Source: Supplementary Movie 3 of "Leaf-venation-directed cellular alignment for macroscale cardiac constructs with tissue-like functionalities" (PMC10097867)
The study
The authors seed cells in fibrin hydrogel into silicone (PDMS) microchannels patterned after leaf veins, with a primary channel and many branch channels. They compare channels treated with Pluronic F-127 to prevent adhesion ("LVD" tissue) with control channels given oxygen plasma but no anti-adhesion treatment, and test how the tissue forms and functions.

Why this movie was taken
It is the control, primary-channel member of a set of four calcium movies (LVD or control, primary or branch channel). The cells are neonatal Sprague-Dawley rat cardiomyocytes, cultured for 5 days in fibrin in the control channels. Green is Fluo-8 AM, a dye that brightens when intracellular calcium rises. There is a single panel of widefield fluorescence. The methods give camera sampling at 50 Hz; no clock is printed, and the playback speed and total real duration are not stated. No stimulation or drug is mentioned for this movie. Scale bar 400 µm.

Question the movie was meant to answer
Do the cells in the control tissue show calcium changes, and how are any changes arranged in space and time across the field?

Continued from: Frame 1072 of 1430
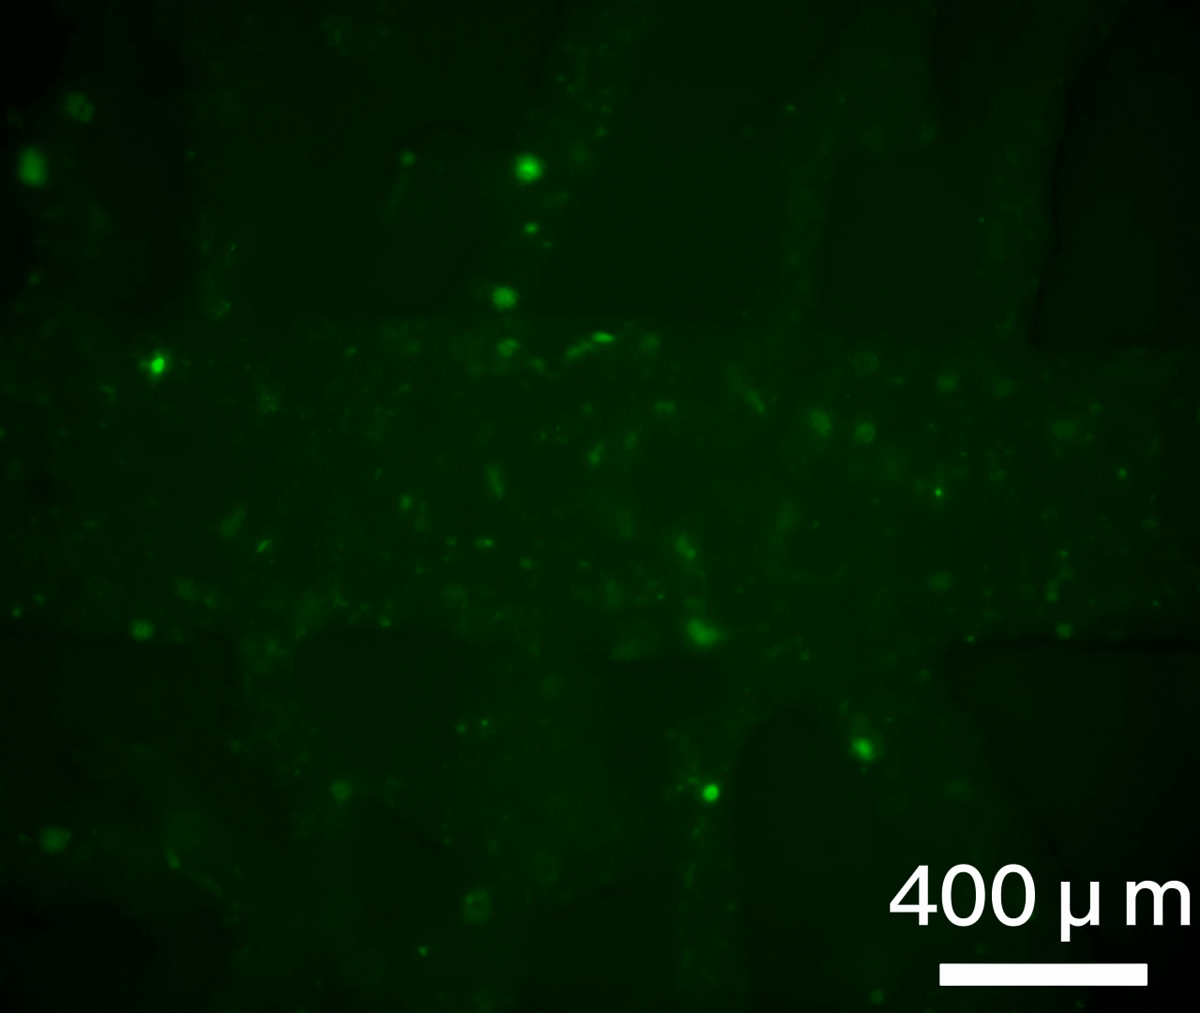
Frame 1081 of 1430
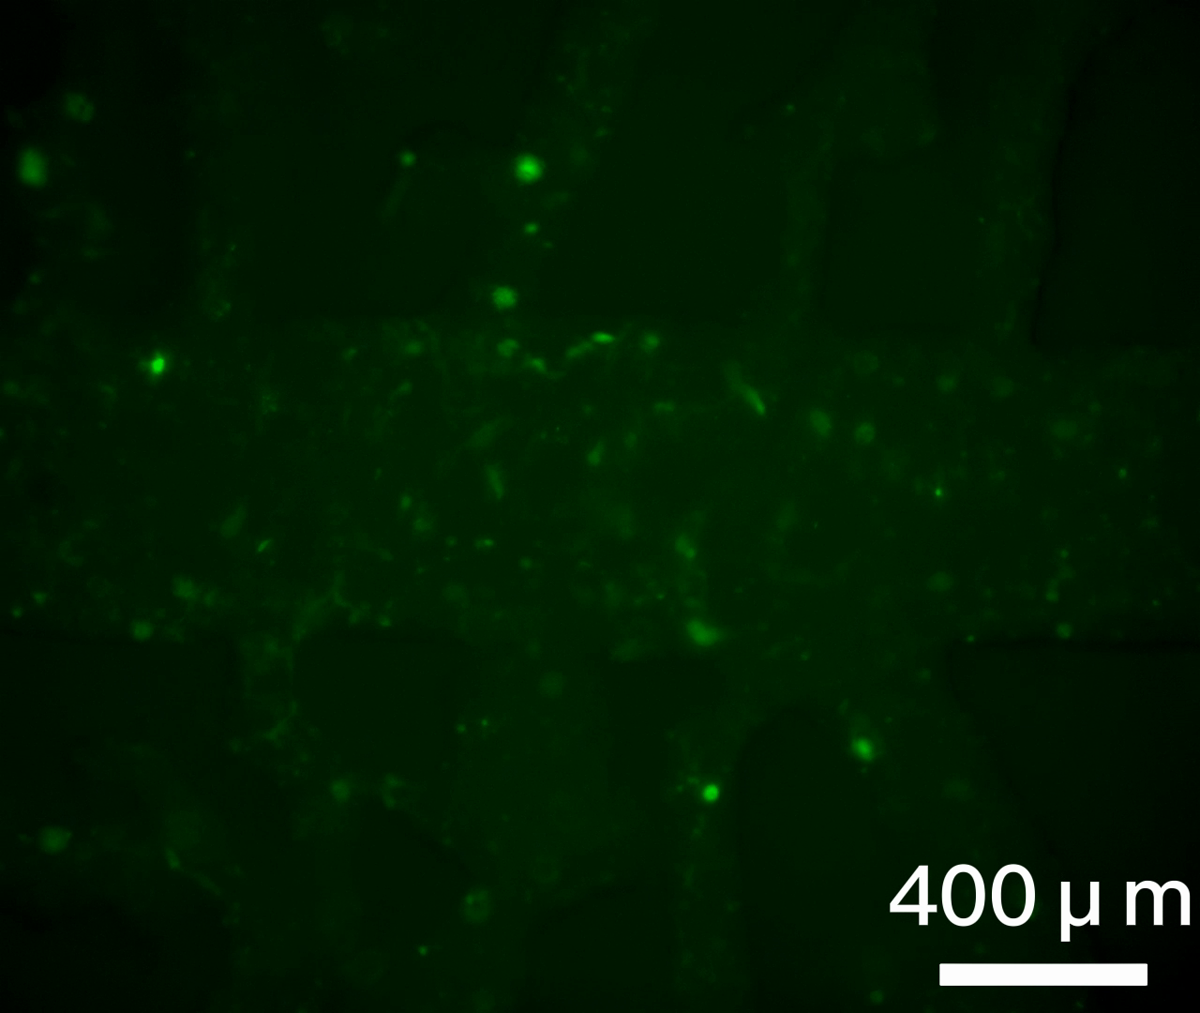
A third wide beat-like event begins, so the tissue can still be recruited after a long stretch of only local firing. Between frames 1072 and 1081, one camera image apart, cells over roughly 1.4 mm of the primary channel raise calcium. They include elongated cells near one wall and the strand running into a branch, along with thin processes and a star-shaped cell within branches on that side. So fast a rise again points to action potentials passing through gap junctions, and the strand's repeated recruitment supports it as part of the conducting path. The branch that led the first two events does not fire, so the event does not need it.

The end-to-end pair near the wall was already raised, so it might have triggered the event, though its lead of about four images could be coincidence. Cells on its side of the channel are furthest advanced, and the opposite part lags. The end that fires by itself barely responds, strengthening the case for poor coupling there.

This comes about 58 images after the second event, roughly twice the first interval of 27. With no wide rise in between, a failed beat or irregular pacing could explain that.

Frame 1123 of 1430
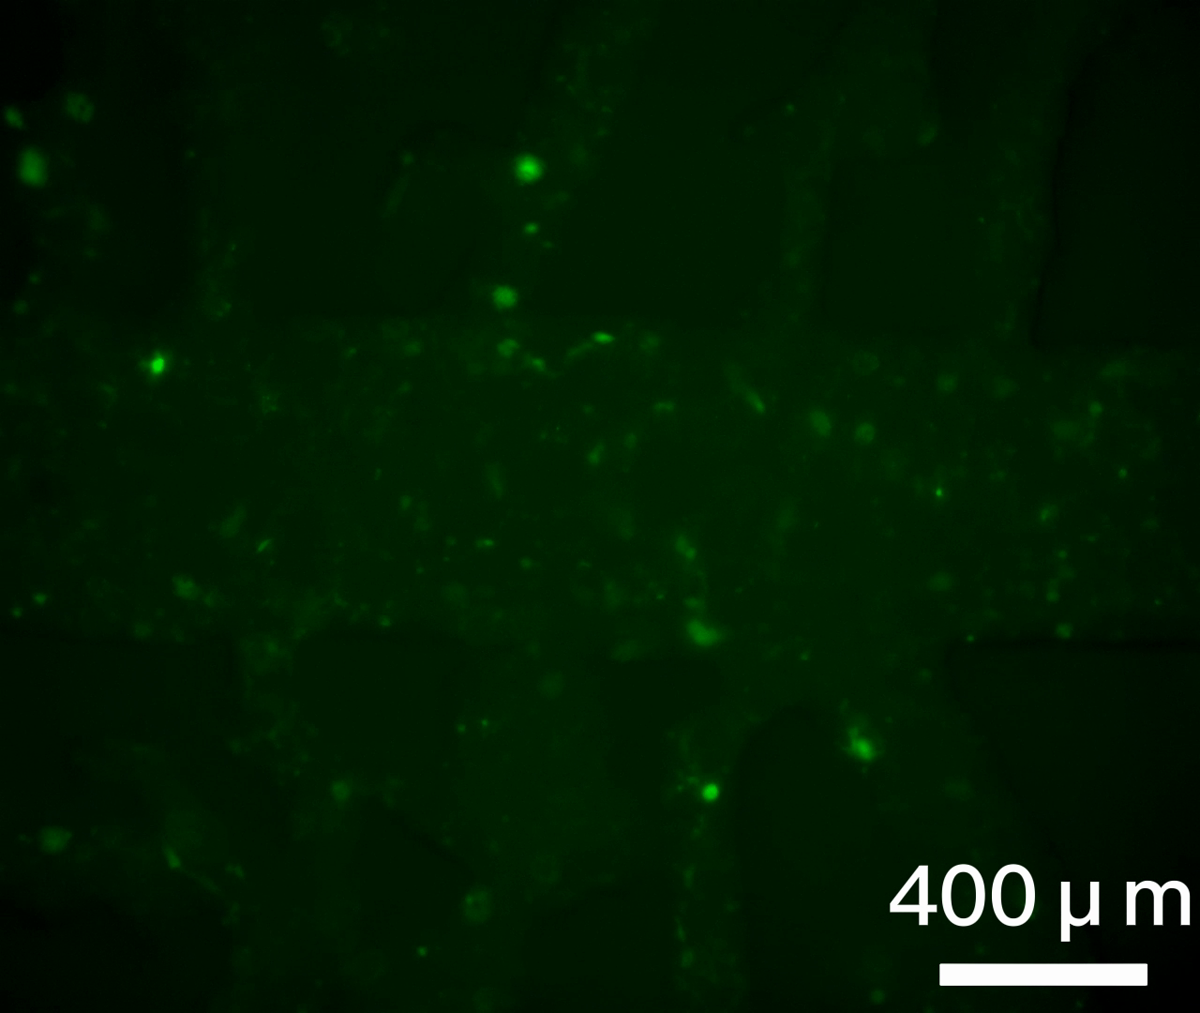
The third wide event ends like the first two in the channel, while several outlying groups fire on their own timing. By frame 1087 a cluster in a branch near one end of the field has flashed, and it fades by about 1102. The curved process near the primary-channel wall rises from 1087, as it did late in both earlier events, which favours delayed conduction into it. The strand running into a branch and several elongated cells dim by 1109–1123, a beat-like recovery. The branched cell at the side-channel wall, which joined the first two events, stays dark throughout, so its earlier participation was not obligatory.

The suspected pacemaker strand in its own branch fires at 1093. At about the same time a different cell, with an already bright body at the wall of an opposite-side branch, lights its short arms. At 1123, cells along the branch that fired at 886 brighten together, and so does the self-firing end of the primary channel. Both are about six images behind the channel event. Very late recruitment is possible, but both have fired without the channel before, so independent rhythms are likelier.

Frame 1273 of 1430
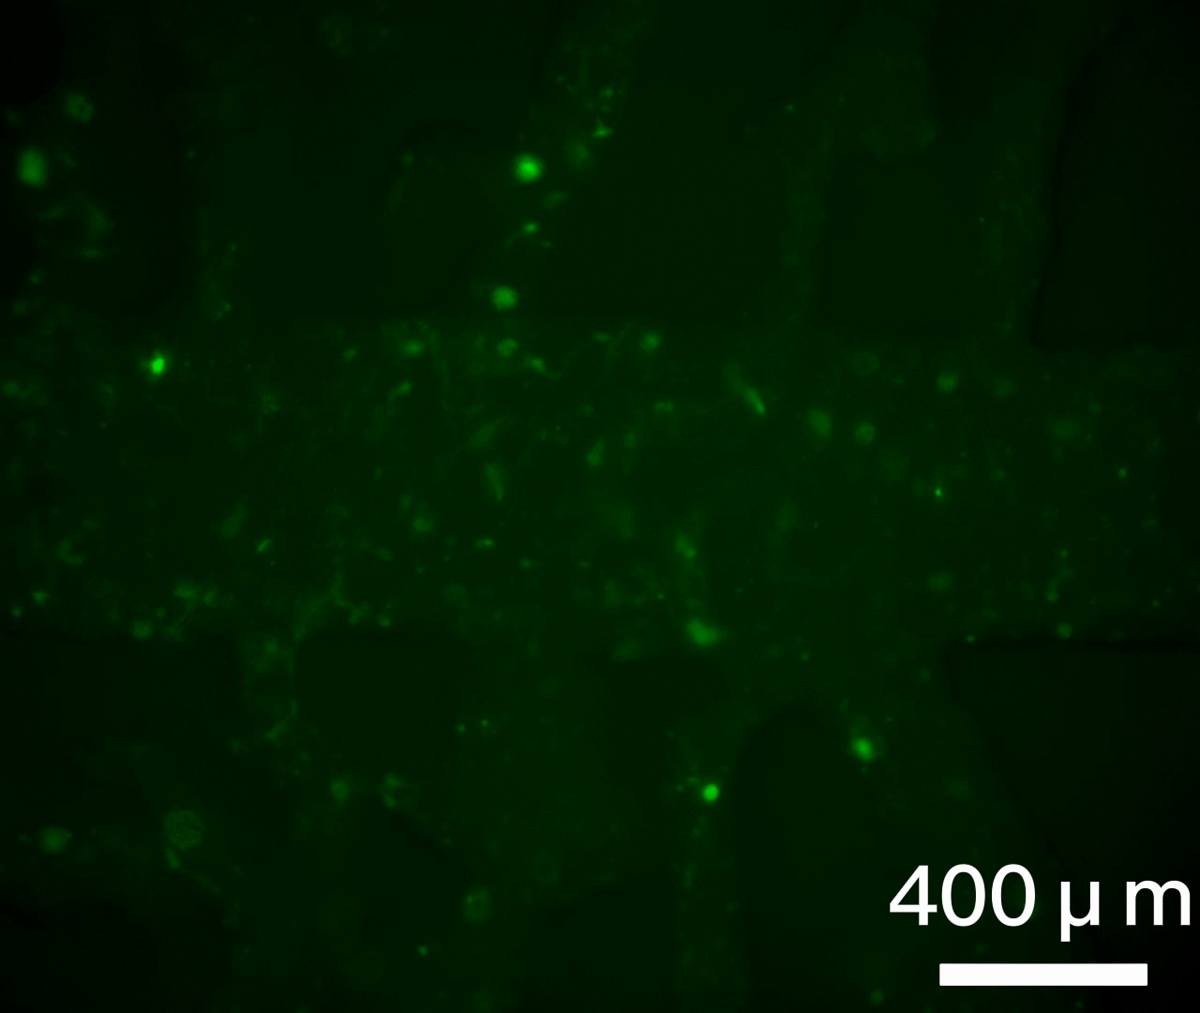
The tissue quietens and then fires a fourth wide beat-like event. Cells still raised at 1123 mostly clear their calcium by 1148–1173, including the curved process near the wall. The pacemaker-like branch strand fires alone at 1186, about 13 camera images after its last firing, with weak responses in cells up to about 0.8 mm away. A large rounded cell beside it is raised at 1222–1273, again repeating its slower response.

The branch that led the first two events fires again from 1258. By 1273, two images later, cells over roughly 1.4 mm of the primary channel, the strand running into a branch and star-shaped cells in two opposite-side branches are raised together, most of the channel cells rising within a single image. Such repeated recruitment suggests a fixed, electrically coupled network, often but not always entered after that branch fires. The self-firing end barely changes so far.

This event follows the third by about 27 images, the same interval as between the first two, and the long gap of 58 is about twice that. A slow pacemaker with one failed beat would fit, as I dismissed regular pacing too soon.

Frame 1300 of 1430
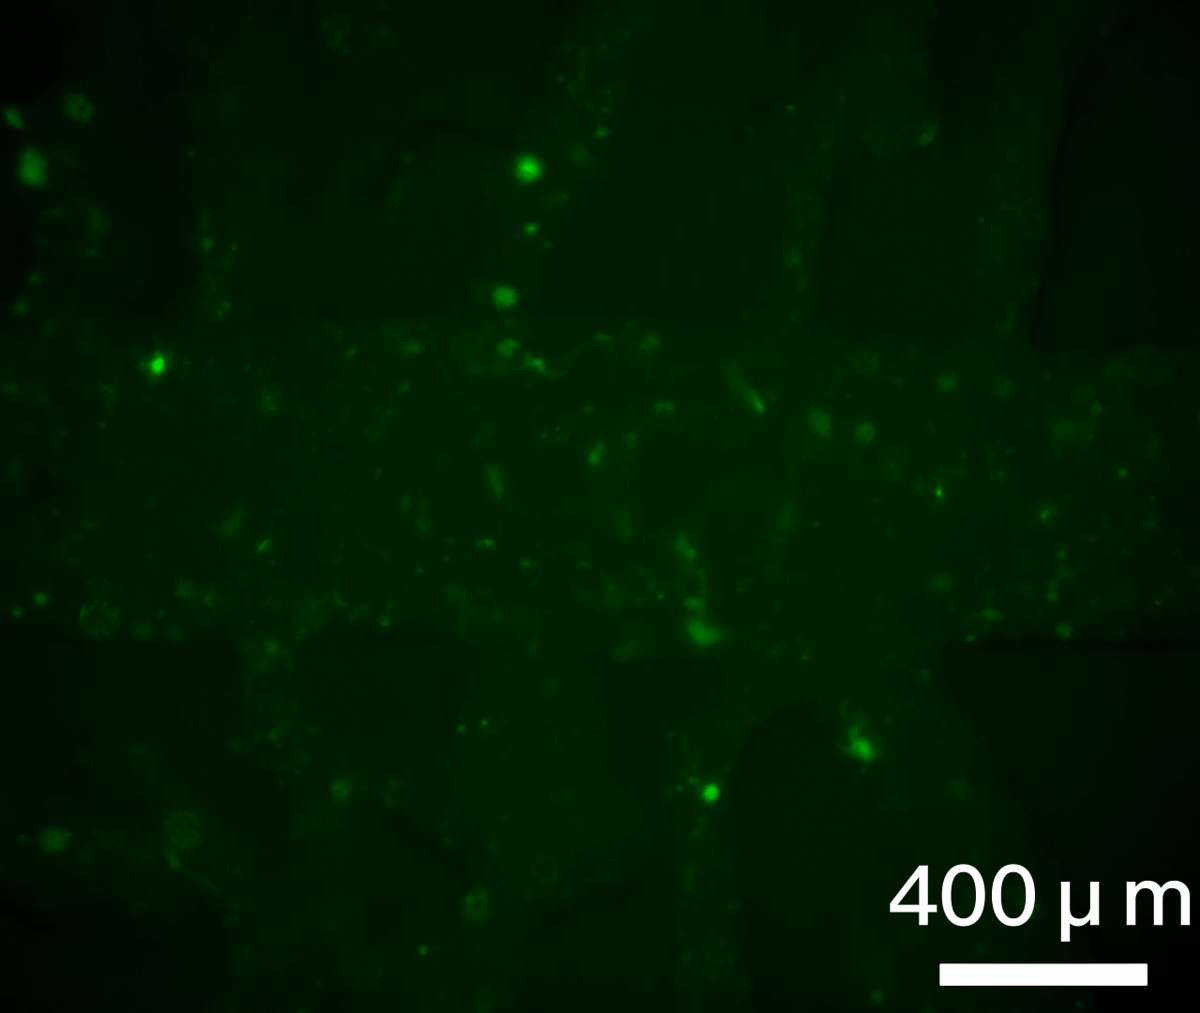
The fourth wide event unfolds like the earlier ones in the channel: the first-activated cells clear calcium while excitation reaches outlying ones. The curved process near the primary-channel wall brightens by frame 1279, one camera image after the channel, and stays raised through 1300. It has now followed all four events, so delayed, weakly coupled conduction fits far better than an independent trigger. Small cells in an opposite-side branch also brighten at 1279. The branched cell at the side-channel wall again stays dark. A different cell, with a bright body at the wall of a branch on the other side, extends its signal into its arms, as at 1093, and holds it.

Early elongated cells, the strand entering the branch and the star-shaped cells dim by 1295–1300, as SERCA and the sodium-calcium exchanger would probably achieve.

At 1288–1294 the self-firing end of the primary channel lights up as a group. It has done so at times unrelated to the wide events, including 229, 337 and 787, so its own rhythm explains this better than delayed recruitment. Some bright cells barely change, and a large rounded cell near the opposite end newly rises, perhaps independently.

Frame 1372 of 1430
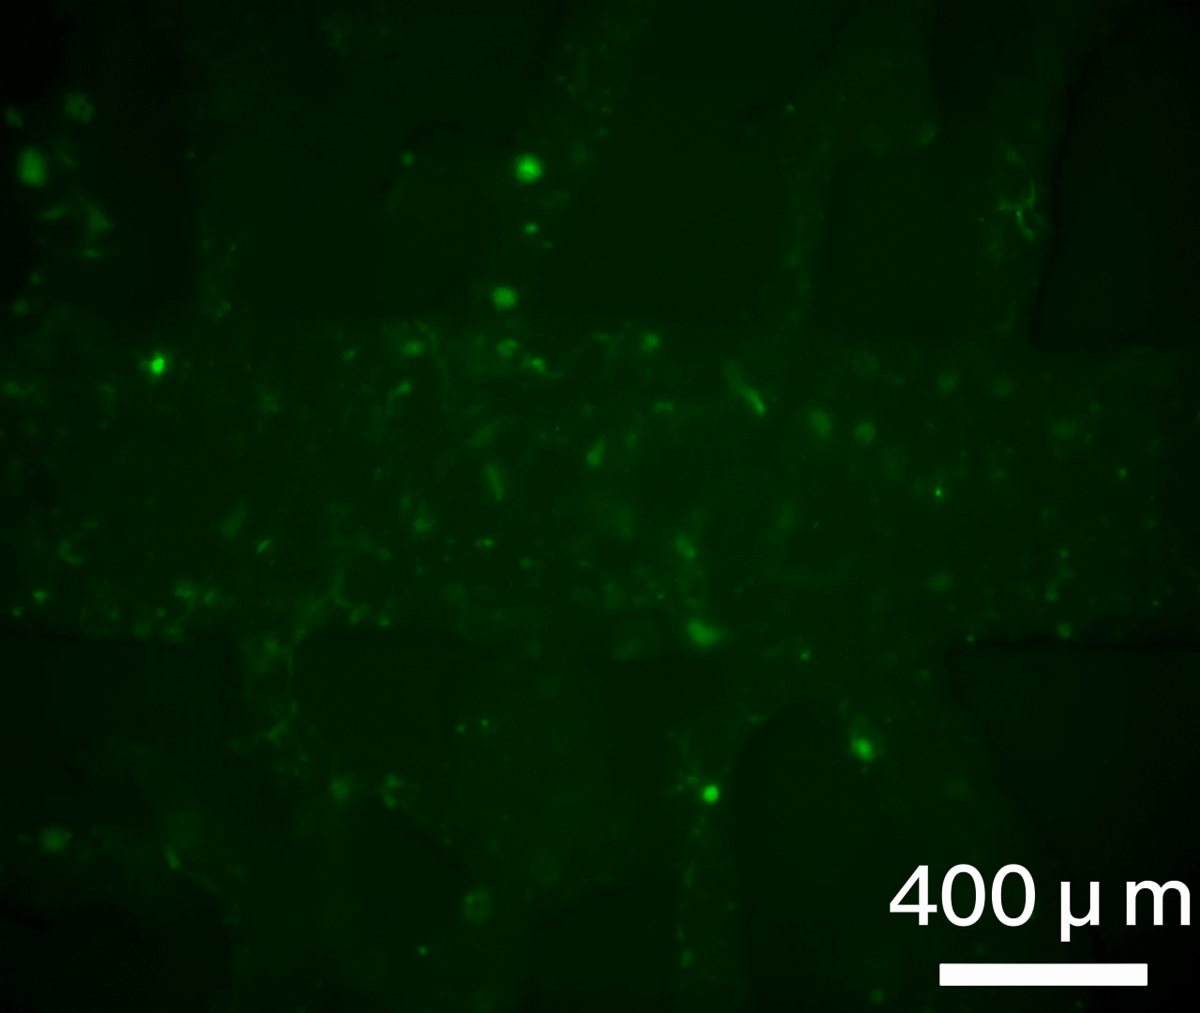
Between wide events the tissue goes quiet except in local pockets, then fires a fifth wide beat. The pacemaker-like branch strand fires alone at frame 1324, about 19 camera images after 1186, and is fading by 1348. Its intervals have ranged from about 13 to 33 images, so it fires irregularly and has not captured the channel. A small group in another branch fires at 1336.

At 1351 the branch that fired at 886 and 1123 lights up again, and at 1366 the branched cell at the side-channel wall brightens. By 1372, three images after that branch and one after the branched cell, elongated primary-channel cells, the strand entering a branch and a cluster in a distant branch, up to 1.8 mm apart, have risen together. Either outlying group may have triggered the beat, since each leads it, but both also fire without the channel. The branch that led three earlier events has not fired. The network is thus reused, presumably through gap junctions, from what look like different starting points. The self-firing end stays quiet so far.

This event follows the fourth by only about 14 images, half the first interval. Firing is irregular, or a faster pacemaker often fails to spread.

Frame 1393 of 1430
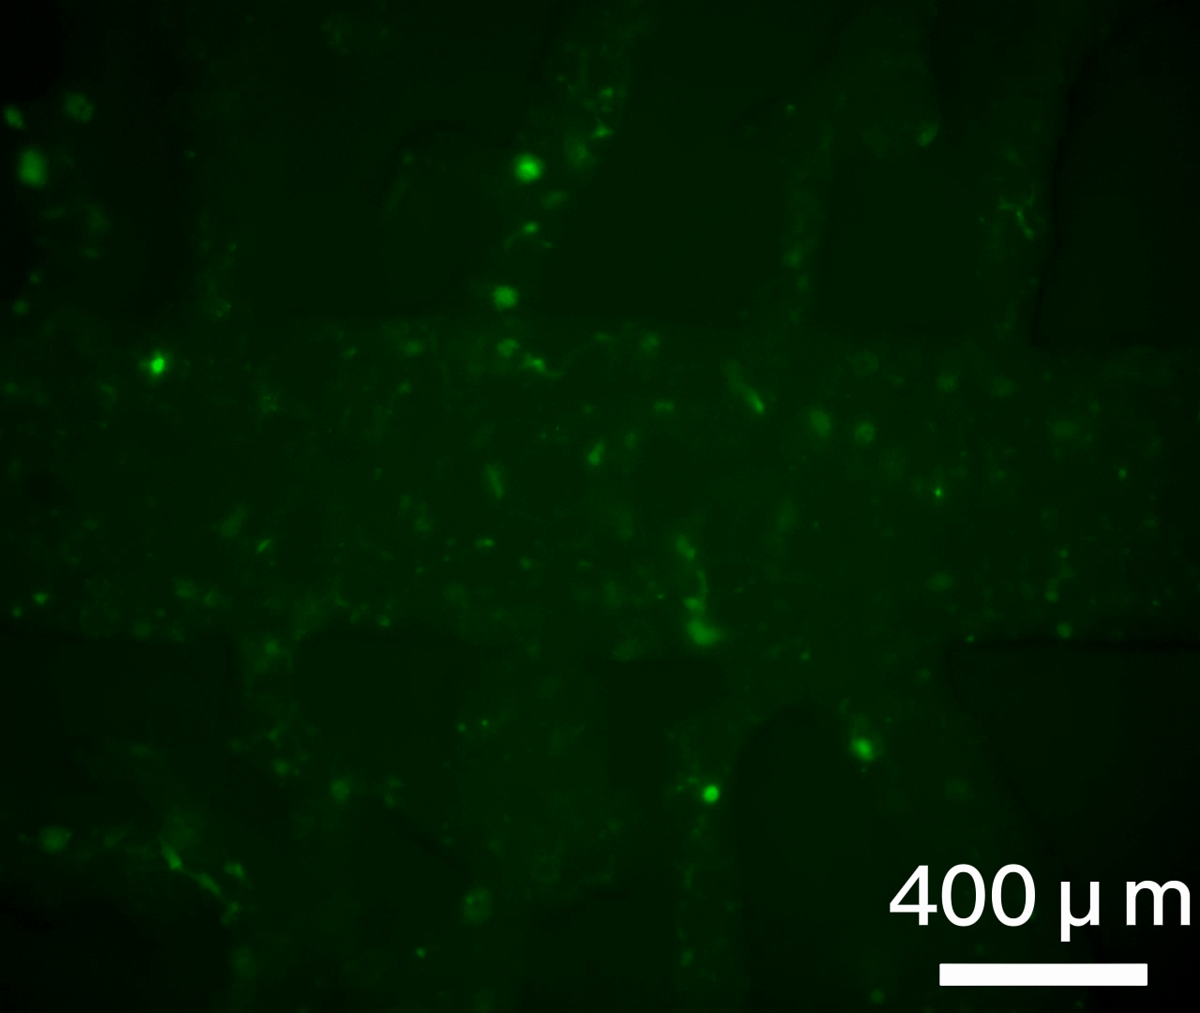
The fifth wide event follows the familiar sequence in the channel: early responders clear calcium while excitation reaches outlying cells. The distant cluster and the line of cells entering a branch are fading by frame 1383 and largely dim by 1393, three camera images after their rise. The curved process near the primary-channel wall begins to brighten at 1381, peaks around 1387 and stays raised. This fifth repeat strongly favours late recruitment of that process through a weakly coupled path.

At 1387, cells along the branch that led the first, second and fourth events rise sharply together, including a thin process beside a small bright body. This time they follow the channel by two images instead of leading it. That reversal suggests excitation can pass either way through the junction, or that the branch keeps its own rhythm and sometimes coincides with the channel. The wall branched cell, which brightened just before this beat, is already declining.

In another branch, the pacemaker-like strand also fires at 1387, about nine images after its last firing and its shortest interval. The wide event may have captured it, or it may fire irregularly. The self-firing end of the primary channel still barely changes.

